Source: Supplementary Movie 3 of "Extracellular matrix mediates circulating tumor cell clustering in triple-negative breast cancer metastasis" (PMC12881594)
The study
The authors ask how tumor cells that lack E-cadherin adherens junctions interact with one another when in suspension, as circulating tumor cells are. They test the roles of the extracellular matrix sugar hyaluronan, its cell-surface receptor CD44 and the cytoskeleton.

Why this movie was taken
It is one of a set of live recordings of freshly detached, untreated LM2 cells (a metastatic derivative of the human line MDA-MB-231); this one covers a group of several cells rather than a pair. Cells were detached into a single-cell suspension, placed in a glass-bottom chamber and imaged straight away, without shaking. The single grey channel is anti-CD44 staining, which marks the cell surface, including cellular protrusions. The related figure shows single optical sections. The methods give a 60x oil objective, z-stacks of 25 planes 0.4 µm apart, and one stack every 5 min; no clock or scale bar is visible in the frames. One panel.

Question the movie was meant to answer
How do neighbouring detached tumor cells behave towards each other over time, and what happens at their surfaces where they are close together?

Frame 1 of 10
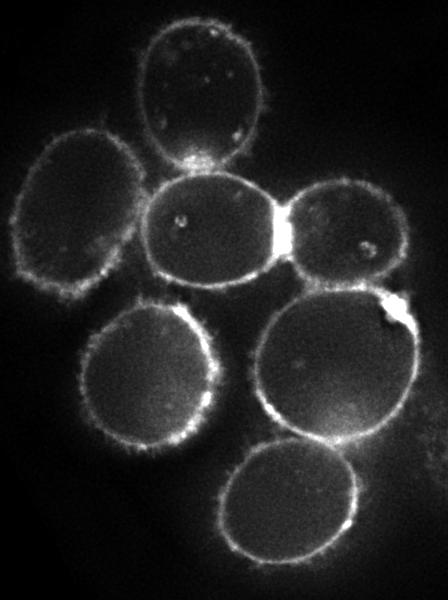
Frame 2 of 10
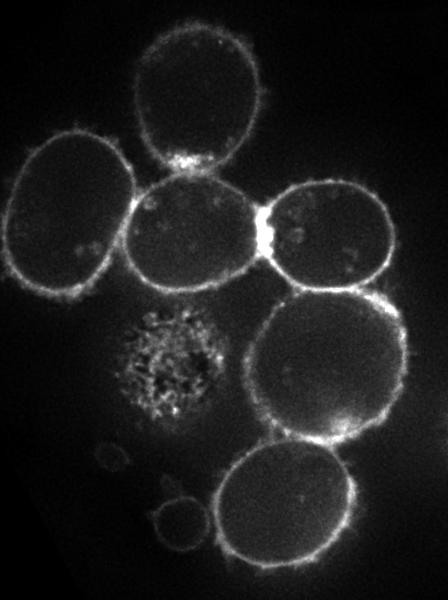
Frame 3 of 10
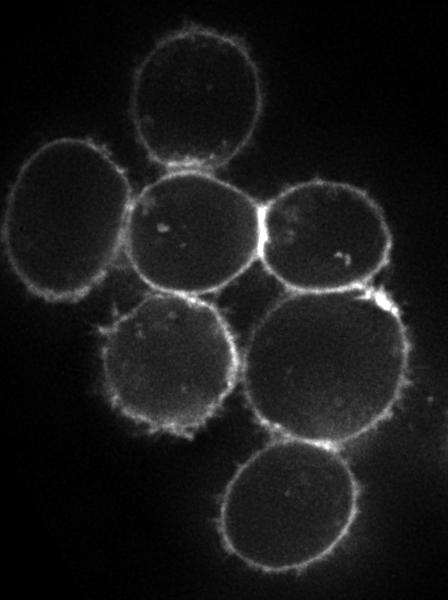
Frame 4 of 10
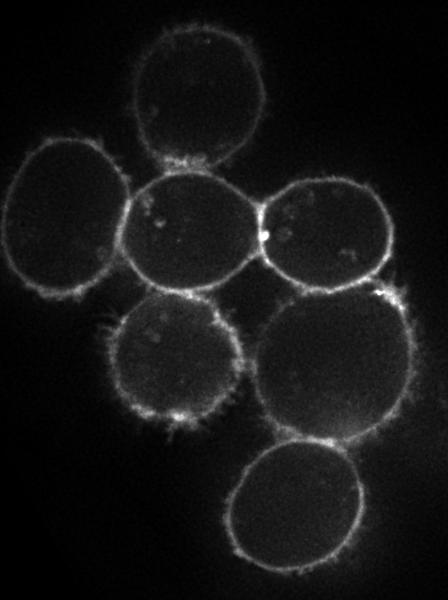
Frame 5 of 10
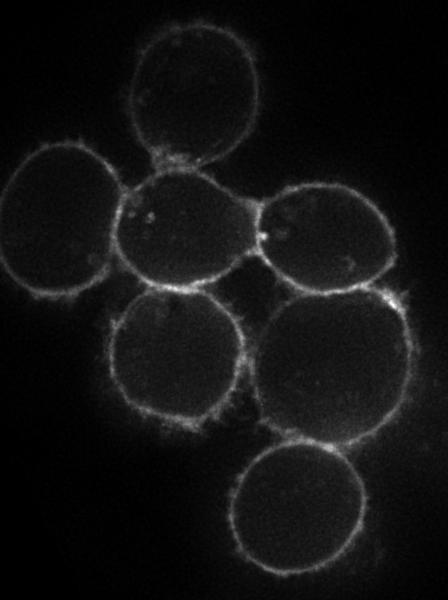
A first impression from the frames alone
The strongest contact loses its extreme CD44 enrichment yet stays attached. The interface begins as a broad saturated band, narrows by frame 3, and by frames 4-5 is a thin line plus one compact bright body. Its brightness relative to free membrane falls, so uniform bleaching alone does not explain the loss. The cells remain attached and later deform together. Inference: high CD44 density may belong to an early phase of contact, with folded membrane flattening or receptor leaving once adhesion is set. This reverses the simple expectation that contacts strengthen by accumulating receptor.

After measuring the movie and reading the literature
One bright tumour-cell contact thins but holds
In one movie, two of seven contacts between tumour cells began with a strong excess of the surface protein CD44 and lost most of it while the cells stayed together; why they lost it could not be tested.

The decisive tests cannot be run: there is one CD44 channel, one optical section and no membrane dye. What follows establishes a loss of signal at one contact, and at a second, but not its cause.

In Movie 3 the central and right-hand cells are already joined when recording starts by a broad, clipped CD44 band. By frame 5 (nominally 20 min) it narrows from about 21 to 7 pixels and stays thin; the cells remain attached to frame 10. Relative to the free membrane of both cells, CD44 across the contact falls from at least 3 to 1.3-1.5, then varies between 0.9 and 2.0 depending on method. One method rebounds after frame 5. The central cell offers little free membrane, but dividing by the right cell alone gives the same fall, 8.1 to 2.2. Bleaching takes free membrane to about half by frame 5; the contact goes to a quarter of an already clipped value.

Two of seven contacts in this movie behave so. The top-central contact falls from 3.3 to 0.9-1.7, but it does not clearly thin. The other five show no comparable fall; two rise. The left-central contact starts broad without a large excess, and the one between the large and lower-left cells stays broad throughout. Thickness and CD44 excess are therefore not tightly linked.

Other movies narrow the claim further. Neither of the two pairs measured shows the loss: Movie 1 rises from 1.2 to 2.7 and ends at 2.4, Movie 2 from 0.85 to about 1.7 and ends at 1.4. In Movie 1 the band narrows while its relative CD44 increases, which is compaction rather than loss. A rise followed by a fall could unite the movies, but no contact was filmed through both.

The explanation I favour, at about 55%, is that crowded protrusions flatten as the contact matures. The paper's electron microscopy and model show this passage, and the contact ends nearer to two plain membranes than to its starting value. Redistribution of existing CD44 patches, receptor clearance, and movement out of the plane remain open; a bright body beside the contact was not shown to hold the lost signal.

The paper describes contact maturation; in the text and figures examined it does not give CD44 at a contact over time. The other opened paper, on CD44 cleavage in aggregates, concerns 24 h. What is left as new is a small measurement within a known process.

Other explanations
1. Redistribution of pre-existing CD44 patches, not tied to contact age (about 20%). For: the large cell's free 95th percentile/median falls 3.9 to 2.0-2.8 late; LL has a bright right margin before in-plane contact (3.1, later 1.7-2.3). Against: LL moves through the plane in frame 2; the large cell's blob lies at a contact edge; Left cell shows no fall (2.36 to 1.9-2.85).
2. Receptor loss by endocytosis, shedding or antibody-driven capping (about 13%). For: compact body beside the contact; CD44 cleavage in MDA-MB-231 aggregates (PMC10692920), though at 24 h. Against: the line is not clearly below two membranes; the lost signal was not traced to the body. Which CD44 antibody was used live was not established.
3. Bright band left the single section, or the contact tilted (about 9%). For: one plane only, cells move, values rebound at frame 6. Against: steady radii of C and R. The test (other planes) cannot be run.
4. Clipping, deconvolution or faster bleaching of dense label (about 3%). Clipping hides early loss; proportional bleaching does not give a 3-fold width change, though clipping inflates the frame 1-2 width.

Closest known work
Nearest opened: PMC12881594 (source; passages and figures): same cells, protrusion-to-membrane maturation by EM and live stills. Left as new: a measured CD44 fall at 2 of 7 contacts in one of its movies. PMC10692920 (passages opened): aggregation promotes CD44 cleavage in MDA-MB-231; differs in being 24 h blots and fixed cells. Abstracts only, not opened: PMC3821644 (CD44 on lymphocyte microvilli) and PMC10036606 (T-cell microvillar contacts through a glycocalyx). Six searches returned no direct match, which is weak evidence of absence.

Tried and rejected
Peak ratio rejected as main measure (clipping). Uniform bleaching rejected by seven-cell free-membrane curves. LL contour failed in frame 2 and was excluded; Left cell touches the image edge in frames 5-7. The claim that contacts in general do not accumulate CD44 was rejected: 2 of 2 pairs followed from the start rise. The idea that every thick contact loses CD44 was rejected: Left-C, Big-LL and Movie 1 do not fit. Checks use hand-placed centres or lines, one observer. Could not be run: other z-planes, membrane-dye ratio, volume-integrated CD44, tracing signal into the bright body.

